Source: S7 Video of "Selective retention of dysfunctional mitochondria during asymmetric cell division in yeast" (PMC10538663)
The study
The authors use budding yeast (Saccharomyces cerevisiae) to ask how oxidative stress inside mitochondria affects their inheritance at cell division. Su9-DAO is a D-amino acid oxidase targeted to the mitochondrial matrix; it makes hydrogen peroxide when D-alanine is supplied.

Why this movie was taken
Two haploid strains were mated so that one zygote holds two mitochondrial populations in a shared cytosol. Green (mtGFP) marks mitochondria from the partner with Su9-DAO; magenta (mtERFP) marks those from the partner without it. Both strains are Δdnm1 Δfzo1, so mitochondria neither divide nor fuse and the labels should stay separate; glucose stopped new label synthesis. Medium contains 100 mM D-alanine; a companion movie uses L-alanine as control. Live imaging at 30°C: deconvolved z stacks (0.5 µm steps) every 3 min for 120 min, played at 2 time points per second. Grey DIC (transmitted-light) images were taken at the beginning and end of the experiment. No scale bar length is stated.

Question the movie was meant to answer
How do the green and magenta mitochondria move and distribute within the zygote and any bud it forms?

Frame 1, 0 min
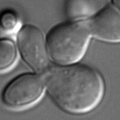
A yeast zygote, made by fusion of two haploid cells, is about to show whether mitochondria under internal oxidative stress are inherited as readily as their neighbours. From other work, yeast mitochondria enter buds along actin cables, pulled by the myosin Myo2 through the adaptors Mmr1 and Ypt11, while anchors such as Num1 and Mfb1 hold part of the population in the mother. Here Su9-DAO turns D-alanine into hydrogen peroxide in the matrix of the mtGFP-labelled mitochondria; the mtERFP-labelled ones lack the enzyme. Without Dnm1 and Fzo1 the two populations should not mix contents, so both meet the same cytosol and transport machinery but differ in where peroxide arises. Some peroxide may still leak between them.

The cells have already mated: a large round lobe and an elongated lobe taper into a common junction, as parental bodies do around a conjugation bridge. A smaller oval lobe sits at that junction. It is probably a medial bud, since zygotes often bud from the bridge, but this single plane cannot prove that its cytoplasm is continuous with theirs. DIC does not distinguish mitochondria here, so their starting distribution, and which parent carried Su9-DAO, remain unknown until fluorescence appears.

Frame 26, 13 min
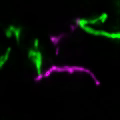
The zygote begins the recording with its two mitochondrial populations in their parental halves, both reaching toward the bridge. This is the first fluorescence stack, following the opening transmitted-light image, so it shows the starting distribution rather than one held for 13 min. Matched to the DIC outline, the elongated lobe holds the mtGFP mitochondria, so it is the Su9-DAO parent, while the round lobe holds a long mtERFP tubule running along its edge. The oval lobe at their junction shows almost no label, which strengthens its reading as a medial bud. It is already large, whereas in ordinary budding mitochondria enter while buds are small (PMC8627559), so delivery here looks late.

The mtERFP population has material at the bridge, next to the bud's entrance. The mtGFP mass narrows to a thin tail that ends beside it. Such tapering would fit tension from Myo2 pulling along actin, but a tethered tubule could look similar, and one fluorescent time point gives no direction of movement. The labels meet without obvious mixing, as expected without Fzo1, and the long tubule fits the loss of Dnm1.

A neighbouring pair also carries the two labels in adjoining lobes, probably a second zygote. No preference for either population is established yet.

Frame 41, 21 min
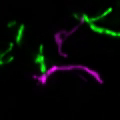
The mtERFP mitochondria are gaining a stronger foothold at the bridge, while the Su9-DAO mitochondria stop just short of it. The mtERFP patch there, joined to the long tubule by only a dim stretch at 13 min, brightens and now runs into it continuously. Without Fzo1, this is more likely one tubule sliding or coming into view than a fusion. Its free end points in different directions from one time point to the next, then appears forked near the bud's entrance. That fits intermittent Myo2 pulling along actin cables, with no sustained entry into the bud yet.

The mtGFP mass stays in its parental lobe. Its thin tail first touches the mtERFP material, then becomes short and blunt, perhaps because it lost a pulling attachment or recoiled against a tether. Tilting could also shorten it, and the zygote as a whole shifts slightly.

In the neighbouring pair, a faint mtGFP tip extends past the junction, so Su9-DAO mitochondria are not simply immobile. Preferential inheritance remains unproven.

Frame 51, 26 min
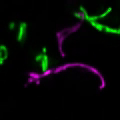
The mtERFP mitochondria are now moving past the bridge and appear to be entering the presumed medial bud, while the Su9-DAO mitochondria stay behind. At 21 min the bright mtERFP front lay directly beneath the mtGFP tip. Over two successive steps it moves beyond that tip and fans into several short ends, with a faint spot farther ahead. This sustained advance fits Myo2 pulling along actin cables better than the earlier back-and-forth probing. The tubule thins behind the front, while its far end remains in the parental lobe and curls along the edge. This suggests stretching between a pulled front and a retained rear. The separate-looking spots are probably tips or bends of one network, since Dnm1 is absent.

The mtGFP mass rearranges, but its leading end still stops at the mtERFP tubule. Weak motor attachment, stronger anchoring or simple crowding could explain this. In the neighbouring pair, mtGFP sends a second tip past the junction, so these mitochondria can still move. The bud boundary is not visible in fluorescence.

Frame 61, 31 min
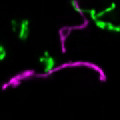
The zygote is now drawing a substantial mass of mtERFP mitochondria into the presumed bud, while the Su9-DAO mitochondria remain outside. The mtERFP front makes a long advance in one step and a shorter one in the next, thickening as it goes, so material is still following its leading tip. Its scattered ends gather into one elongated bundle, supporting the earlier view that they belonged to a single network. Myo2 pulling along actin cables probably drives this. A thin strand still links the bundle to the parental tubule, whose far end first uncurls, then stays near the opposite side of its lobe, as an anchor would hold it. The signal on the bud side more than doubles, yet the parental tubule neither shortens nor dims overall. The supply is therefore probably tubules that were bunched at the bridge or lay outside the imaged depth, rather than the visible tubule being hauled across.

The mtGFP mass bends and compacts, but its tip still only meets the mtERFP strand. Peroxide-linked loss of transport or stronger retention could explain this, as could a crowded entrance. In the neighbouring pair, mtGFP and mtERFP extend side by side past the junction, toward an out-of-focus cell that may be that zygote's own bud, so Su9-DAO does not abolish movement.

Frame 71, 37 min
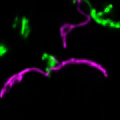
The mtERFP mitochondria now run deep into the presumed bud, lining it in a long arc, while most of the Su9-DAO mitochondria still wait outside. The compact bundle first lengthens and curves, then thins and opens into several strands as its front reaches the edge of the view. Bundled tubules are probably being spread along the bud's rounded cortex by Myo2 and then held there, for instance by Mmr1 near the tip.

The strand linking bud to parent changes from nearly straight to a dip between two arcs, as expected if it follows both cortices and turns inward at the neck. It no longer looks simply taut, which weakens the tension reading, although its far end still stays across the parental lobe.

The mtGFP tip, previously stopped at this strand, now sends a faint extension just across it. This could be a first probe of the entrance or only overlap in depth. A short mtERFP branch also overlaps the mtGFP mass, without broader mixing of labels.

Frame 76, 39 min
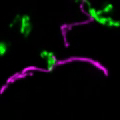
The Su9-DAO mitochondria have failed to turn their first possible probe into entry. The faint mtGFP extension across the mtERFP strand is gone, and the tip again ends bluntly at that strand. A motor attachment too brief to haul the mass through would explain this, as would an anchor pulling it back, but the extension may only have been overlap in depth.

The mtERFP mitochondria keep their hold on the presumed bud and rearrange there. Their bundle separates into two strands, one leading to the neck and one with a free end pointing back toward it, so the network is probably folded or branched. The dip at the neck flattens while the far end stays put across the parental lobe, which could mean renewed tension or just a shift of the tubule at the neck.

In the neighbouring zygote, the mtERFP loop closes into a bend with a short stub, while a faint mtGFP strand still extends past the junction.

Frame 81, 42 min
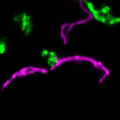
The zygote's mtERFP network has parted, or nearly so, at the neck: one portion is in the presumed bud and the other in the parental lobe. The thin strand that joined them gives way in a single step to a small gap flanked by bright ends. Roughly two fifths of the visible mtERFP signal lies on the bud side. Material has drawn up on both sides, and the parental tubule's far end now hooks further around its lobe, as expected if stretching had thinned the strand until it snapped and recoiled. Because Dnm1 is absent, this would have to be mechanical breakage or pinching by a closing neck. A thread too thin to detect could still cross, and nothing here shows cytokinesis.

In the bud, the free end now reaches toward the neck and the strands enclose a small opening, supporting a folded or branched network.

The Su9-DAO mitochondria draw their blunt tip back and round up on the parental side. They do not move into the gap, but a gap in the mtERFP label need not be an open passage: if the neck is closing, their failure to enter now says little about crowding. In the neighbouring zygote, the mtERFP bend reopens into a loop.

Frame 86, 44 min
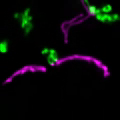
The zygote's mtERFP network now looks truly divided. The gap at the neck widens as both cut ends draw back, the bud portion ending bluntly and the parental one shrinking to a small spot beside the mtGFP mass. This strengthens the case for separation, though it still cannot tell a snapped thread from one pinched at the neck. The bud keeps its share: its strands close up into a single thick bundle, as folded tubules would once slack, while its leading end pulls back slightly. In the parental lobe, the hooked far end shortens and thickens, so hooking alone was weak evidence of recoil.

The Su9-DAO mitochondria lengthen toward the neck and overlap the mtERFP spot, but do not cross the widened gap. Crowding by the mtERFP strand therefore explains their exclusion less well; poor motor attachment, retention or a closing neck remain possible.

In the neighbouring zygote, the mtERFP loop opens into a free end pointing back toward the junction, where mtGFP gathers in a bright patch overlapping mtERFP, probably stacked rather than fused.

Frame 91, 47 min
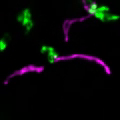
The zygote's divided mtERFP network stays divided, with each half reorganizing on its own side of the neck. The gap persists and widens slightly as the small mtERFP spot beneath the mtGFP mass disappears, probably drawn back into the parental tubule or shifted in depth. Persistence favours real separation, although closure of the neck remains unseen.

In the presumed bud, the network bunches into a thick middle with a blunt neck-facing end, while a thin strand runs to a small swelling near the bud's far end. A tip still held there could give this shape as the rest slackens or folds. In other work the adaptor Mmr1 is degraded after mitochondria enter the bud, freeing them from Myo2 (PMC9010424), so slackening may mean release from the motor. The parental tubule smooths out, losing its hook.

The Su9-DAO mitochondria bend but still meet only the parental mtERFP end, and none visibly enters the bud. Whether the neck is still open to them cannot be told from the gap in label.

In the neighbouring zygote, the mtERFP free end folds against its partner strand. Its mtGFP forms two rounded bodies at the junction, and the strand beyond fades, so extension there has not become sustained transfer.

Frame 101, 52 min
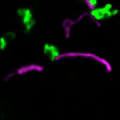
The first zygote keeps its divided mtERFP network, with one share in the presumed bud and the gap in label at the neck unclosed. In the bud, the thick bundle holds its place while the strand to the far end fades and loses its terminal swelling. Material may have drained into the bundle or left the focal range, so a firm hold at the tip is less certain. The parental tubule smooths, and the Su9-DAO mitochondria fold into a compact mass beside its end, again without entering. The mass now spans only about half the length it had at the start, and it has gathered at the neck-facing end of its lobe.

The neighbouring zygote changes more. Its mtERFP network puts out a short stub at the junction, which lengthens along the mtGFP mass into what is probably the Su9-DAO parent's lobe. Transport or cortical capture could extend it. One rounded mtGFP body shifts farther along the mtERFP strand that leads out of view, where an out-of-focus cell lay at the start. It looks separate from its mass, though probably still joined by an undetected thread since Dnm1 is absent. If that cell is this zygote's bud, some Su9-DAO material may be entering it.

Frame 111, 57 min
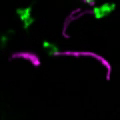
The presumed bud appears to pivot about the neck, swinging its whole mtERFP share by about 30 degrees in one step while the gap to the parent persists. The bundle's neck-facing end barely moves while its distal end sweeps across, and neighbouring cells stay put, so this is no drift of the field. The bundle also bows and the faint distal strand is drawn in, so the network is not firmly held at its earlier distal site. A daughter hinging on its mother after division would look like this, though the network sliding across the cortex could contribute and no cell boundary is visible to decide.

In the parental lobe, the mtERFP tubule's far end later extends and bends, probably along the cortex. The Su9-DAO mass thins and dims to one bright spot and a faint body overlapping that tubule's near end, without entering the bud. Another cell's mtGFP also dims while a third stays bright, so movement in depth is likelier than uniform bleaching; damage is not shown.

In the neighbouring zygote, the mtERFP stub beside the mtGFP mass disappears, so that extension was not stable transfer. Its loop lengthens, then opens into a free end, and the separate mtGFP body largely leaves view.

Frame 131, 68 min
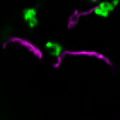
The mtERFP mitochondria are on the move again on both sides of the neck, and the parental tubule is sliding back toward the junction. Its far end briefly extends, then withdraws and fades, while its near end first dims and then pushes a new arm past the Su9-DAO mass. Advance at one end with withdrawal at the other fits Myo2 hauling a whole tubule, perhaps toward a new bud site or the other parental lobe. The arm does not rejoin the first bud's share, so separation still holds.

In that presumed bud, the compact bundle unfolds into a longer, thinner arc with a hooked distal end, probably spreading along the cortex. Its tilt also increases, so the bud may be pivoting.

The Su9-DAO mitochondria keep their bright spot while the faint body sharpens into a curved tubule. This recovery supports the earlier depth explanation over bleaching, and they still do not enter the bud.

In the neighbouring zygote, the mtERFP network shortens into a small loop on one strand, and its mtGFP mass stays compact at the junction.

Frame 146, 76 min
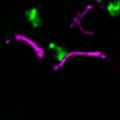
The parental mtERFP tubule keeps withdrawing its far end, but its leading arm probes beside the Su9-DAO mass instead of advancing steadily. The arm reaches out, swings toward a different side, then straightens with almost no net gain while the tubule behind brightens. Brief Myo2 attachments to differently oriented cables could do this. Slackening or bunching now fits as well as my earlier idea of hauling the whole tubule.

The bud's mtERFP share thickens at its neck-facing end. Its distal spot separates, rejoins and separates again, so a thread too thin to detect probably links them.

The Su9-DAO mitochondria draw into a wedge along the mtERFP arm and a rounder spot on a faint stalk, and still do not enter the bud. Rounding could reflect oxidative damage, but other mitochondrial conformations look similar.

In the neighbouring zygote, an mtGFP finger extends along the mtERFP strand and disappears by the next time point. The mtERFP loop opens into a long, curved arm; its junctional strand then nearly parts from the retreating mtGFP mass.

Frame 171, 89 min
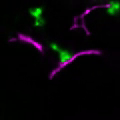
The parental mtERFP tubule has turned its probing into a real advance. Its leading arm first kinks sharply and shortens, then lengthens over successive time points until it reaches well past the Su9-DAO mass, while its far end withdraws modestly. That favours my earlier idea of hauling over simple slackening, probably by Myo2, though some stretching may contribute. The destination, a new bud or the other parental lobe, cannot be told without an outline, and the arm is not rejoining the first bud's share.

The Su9-DAO mitochondria stay alongside this tubule without following it. Their round spot broadens into a tapered tip on a thicker stalk, so the rounding was reversible and is weak evidence of damage.

In the first bud, the mtERFP bundle thins and its distal spot becomes a strand that joins it, supporting the hidden thread.

In the neighbouring zygote, the mtERFP strand reaches back to the mtGFP mass and overlaps its edge, reversing the near-parting, while its rear branches close into a small loop.

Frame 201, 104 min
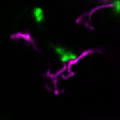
The mtERFP mitochondria have followed their advance with a second spread, filling territory that no Su9-DAO mitochondria enter. The leading arm lengthens sharply in one step, stalls and bends, then hooks at its tip and opens into rings and branches. Myo2 probably pulls different parts along separate actin cables, and the thick tubule may have been a folded network coming apart. The rounded sweep of strands suggests the cortex of a second bud, though the other parental lobe remains possible. With Fzo1 absent, the rings are more likely unfolded or overlapping strands than new fusions. The largest ring opens by the end, and the branched portion is nearly detached from the parental tubule, which keeps a retained, fading far end.

The Su9-DAO mass touches this moving tubule throughout but only reshapes; one brief extension retracts. This favours poor transport or stronger retention over lack of access.

In the first bud, the mtERFP share gathers distally, leaving a faint neck-facing tail. In the neighbouring zygote, the mtERFP loop repeatedly reshapes and opens.

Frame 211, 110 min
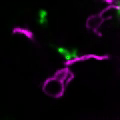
The mtERFP mitochondria are settling into what now looks more like a second bud. The branched portion first rejoins the parental tubule through a thick bridge, then narrows to a thin waist beside the Su9-DAO mass, as tubules funnelled through a bud neck might. Since Fzo1 is absent, a hidden thread probably persisted, so the near-detachment at 104 min was likely misleading. Beyond the waist, strands round into a large smooth ring with smaller loops, probably following the cortex or wrapping a vacuole. The parental tubule's far end brightens and extends again, so its fading was no lasting withdrawal; both delivery and retention continue.

The Su9-DAO mitochondria open into a forked shape whose tips touch the mtERFP tubule at the waist, yet none passes. They change shape while failing to transfer, which fits weak motor coupling or strong anchoring. The tiny dark centre in one tip may be a deconvolution effect rather than a stress-induced ring.

The first bud keeps its mtERFP share as its tail shortens. In the neighbouring zygote, the loop closes, then enlarges and reopens. A bright mtERFP mass also comes into view beside its junction, possibly the share that had earlier run out of view toward its own bud.

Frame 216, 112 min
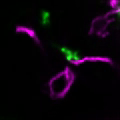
The mtERFP mitochondria in the presumed second bud have lost their visible link to the parental tubule, repeating the gap seen at the first bud. The thin waist disappears in one step. The bud network keeps a pointed apex facing the gap, while the parental tubule's near end draws back slightly beneath the Su9-DAO mass and its far end reaches farther across the lobe. A stretched thread snapping, or pinching at the neck, would fit without Dnm1. However, the near-detachment at 104 min reversed, so a hidden thread remains possible.

Beyond the gap, the ring and smaller loops rearrange into one elongated loop with a short strand at its apex, probably as strands slide along the cortex or around a vacuole.

The Su9-DAO mitochondria sharpen their fork but still do not cross. The dark centre in one tip is gone, so it was no lasting ring. In the first bud, the mtERFP tail lengthens again toward the neck. The neighbouring zygote's loop opens again.

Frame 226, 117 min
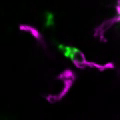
The two mtERFP shares stay apart across the second neck and reshape independently, which strengthens the case for real separation, as at the first bud. In the presumed second bud, the large loop first narrows, with faint strands trailing beside it, then collapses into a thick hooked bundle. Its pointed apex becomes a rounded clump, as slack tubules would bunch once no longer held toward the parent, while a small curl remains distally.

The parental mtERFP tubule grows wavy, as if tension had eased, then splays its near end into two arms. An arm of the Su9-DAO mass completes the ring, so both populations border one round, unlabelled space. It is only about a sixth as wide as the round parental lobe, small for a zygote's nucleus, so it is more likely a small vacuole or simply the opening between splayed tubules. Each label keeps its own sector, consistent with contact without fusion. The mtGFP mitochondria can therefore still bend and extend, yet none enters either bud.

The first bud keeps its mtERFP bundle, although its neck-facing tail fades. In the neighbouring zygote, the mtERFP loop folds into closely packed strands.

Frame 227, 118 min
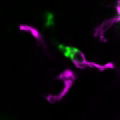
The zygote shows no detectable change: its mtERFP and Su9-DAO mitochondria keep the same shapes and positions as at 117 min. Because stacks were taken every 3 min, this is probably the same time point displayed again, so the stillness does not show that transport has stopped, nor does it independently confirm that the shares have separated.

The distribution therefore stands as before. Both presumed buds hold mtERFP mitochondria, the parental lobe retains an mtERFP tubule, and the mtGFP mitochondria remain on the parental side, sharing the border of the unlabelled space without visible mixing. That is consistent with a bias against inheriting peroxide-producing mitochondria. Only the L-alanine control can say whether peroxide causes it, rather than the position of the buds or a difference between the parents, and the bud outlines still need the final DIC image.

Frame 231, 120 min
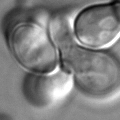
The zygote ends with two bud-like cells at its junction, and both hold only mtERFP mitochondria in the last fluorescence view. The first oval lobe is now a large, rounder cell with a complete outline and a dark cleft toward the zygote, and its mtERFP bundle lies wholly inside. It has grown much wider and now lies alongside the elongated parental lobe, which confirms that it pivoted about the junction. This supports division, so neck closure probably helped part that network, although DIC cannot prove cytoplasmic separation. The second share falls in a rounded cell below the bridge, distinct from both parental lobes. That makes a second bud more likely than delivery into the other lobe, and its hooked bundle follows the cell's edge.

The mtGFP mass sits in the bridge region, close to both necks, so distance alone poorly explains its exclusion. Weak Myo2 coupling or stronger retention remains likelier. DIC shows no clear vacuole inside the shared ring, leaving its contents uncertain. The outcome fits selection against peroxide-producing mitochondria. In the companion L-alanine zygote both populations entered the bud side by side, which strengthens that reading, but one zygote per condition cannot establish the cause.

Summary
Budding yeast probably stock buds through competition between Myo2-driven pulling along actin and cortical anchoring. Here one zygote's two mitochondrial populations faced that shared machinery, with D-alanine fuelling peroxide production inside the mtGFP set. Times below are frame labels: because the opening DIC image is held, 13 min on the label is the first fluorescence stack (0 min of imaging) and 117 min is the last (120 min).

At 13 min each population lay in its own parental half, reaching toward the bridge. The mtERFP tubule probed the bridge by 21 min, advanced from 26 min, and ran deep into the first bud by 37 min. The parental tubule did not shrink meanwhile, so the bud was probably fed by tubules bunched at the bridge or outside the imaged depth. The link parted around 42 min, leaving roughly two fifths of the visible mtERFP signal in the bud, which then pivoted about the neck (52–55 min). From 68 to 89 min the parental tubule probed again, then advanced. By 104 min it spread branches into a presumed second bud, and their visible link was lost at 112 min.

The mtGFP mass shortened to about half its starting span, then bent and forked beside these tubules but never visibly entered either bud lastingly. Final DIC (120 min) shows two bud-like cells where the mtERFP shares lie, while the parental side keeps both populations.

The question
The mtERFP mitochondria moved from their parental lobe through the bridge region into two successive presumed buds, leaving a parental share behind. The Su9-DAO mitochondria stayed on the parental side, near the necks. The 37, 52 and 104 min frames show this, and 120 min DIC supports the bud outlines.

The movie answers the distribution question clearly for this zygote, with slight uncertainty about the faint mtGFP extension at 37 min, gone by 39 min, and the out-of-focus second bud. It answers only partly whether stress biases inheritance. In the companion L-alanine zygote both labels entered the bud side by side, and in the companion D-alanine diploid the mtGFP stayed in the mother beside the neck, so the bias fits peroxide. These are still single cells. In the neighbouring zygote here, mtGFP and mtERFP both ran out of view toward a possible bud (31–57 min), so exclusion there cannot be claimed.

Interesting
1. The mtERFP network parts at both necks despite lacking Dnm1 (39–42 and 110–112 min). The L-alanine zygote's network also parts at the neck, and its daughter swings aside about 12 min later, so this needs no peroxide and probably accompanies division. I am confident about the first separation, less about the second, and unsure whether the thread snaps or is pinched. Septin and plasma-membrane markers, with matrix photobleaching across the neck, would test it.

2. The mtGFP mass moves and reshapes beside advancing mtERFP tubules without being carried along (52–112 min). Close access therefore seems insufficient before the second bud fills, and poor Myo2 coupling or stronger anchoring is possible. Confidence is high for the behaviour, low for the cause. Imaging Myo2 and Mmr1, deleting Num1 or Mfb1, or forcing Myo2 attachment would separate these.

3. The mtGFP mitochondria of both zygotes compact: the neighbour's extended strands at 37 min halve in span by about 65 min. In the L-alanine zygote the parental mtGFP stays in long tubules. Peroxide may promote collapse, though depth, folding, lost tension or pulling into the control's bud could contribute; confidence is moderate for the shape change, low for the cause. A matrix peroxide sensor and three-dimensional shape measurements in more zygotes would test it.

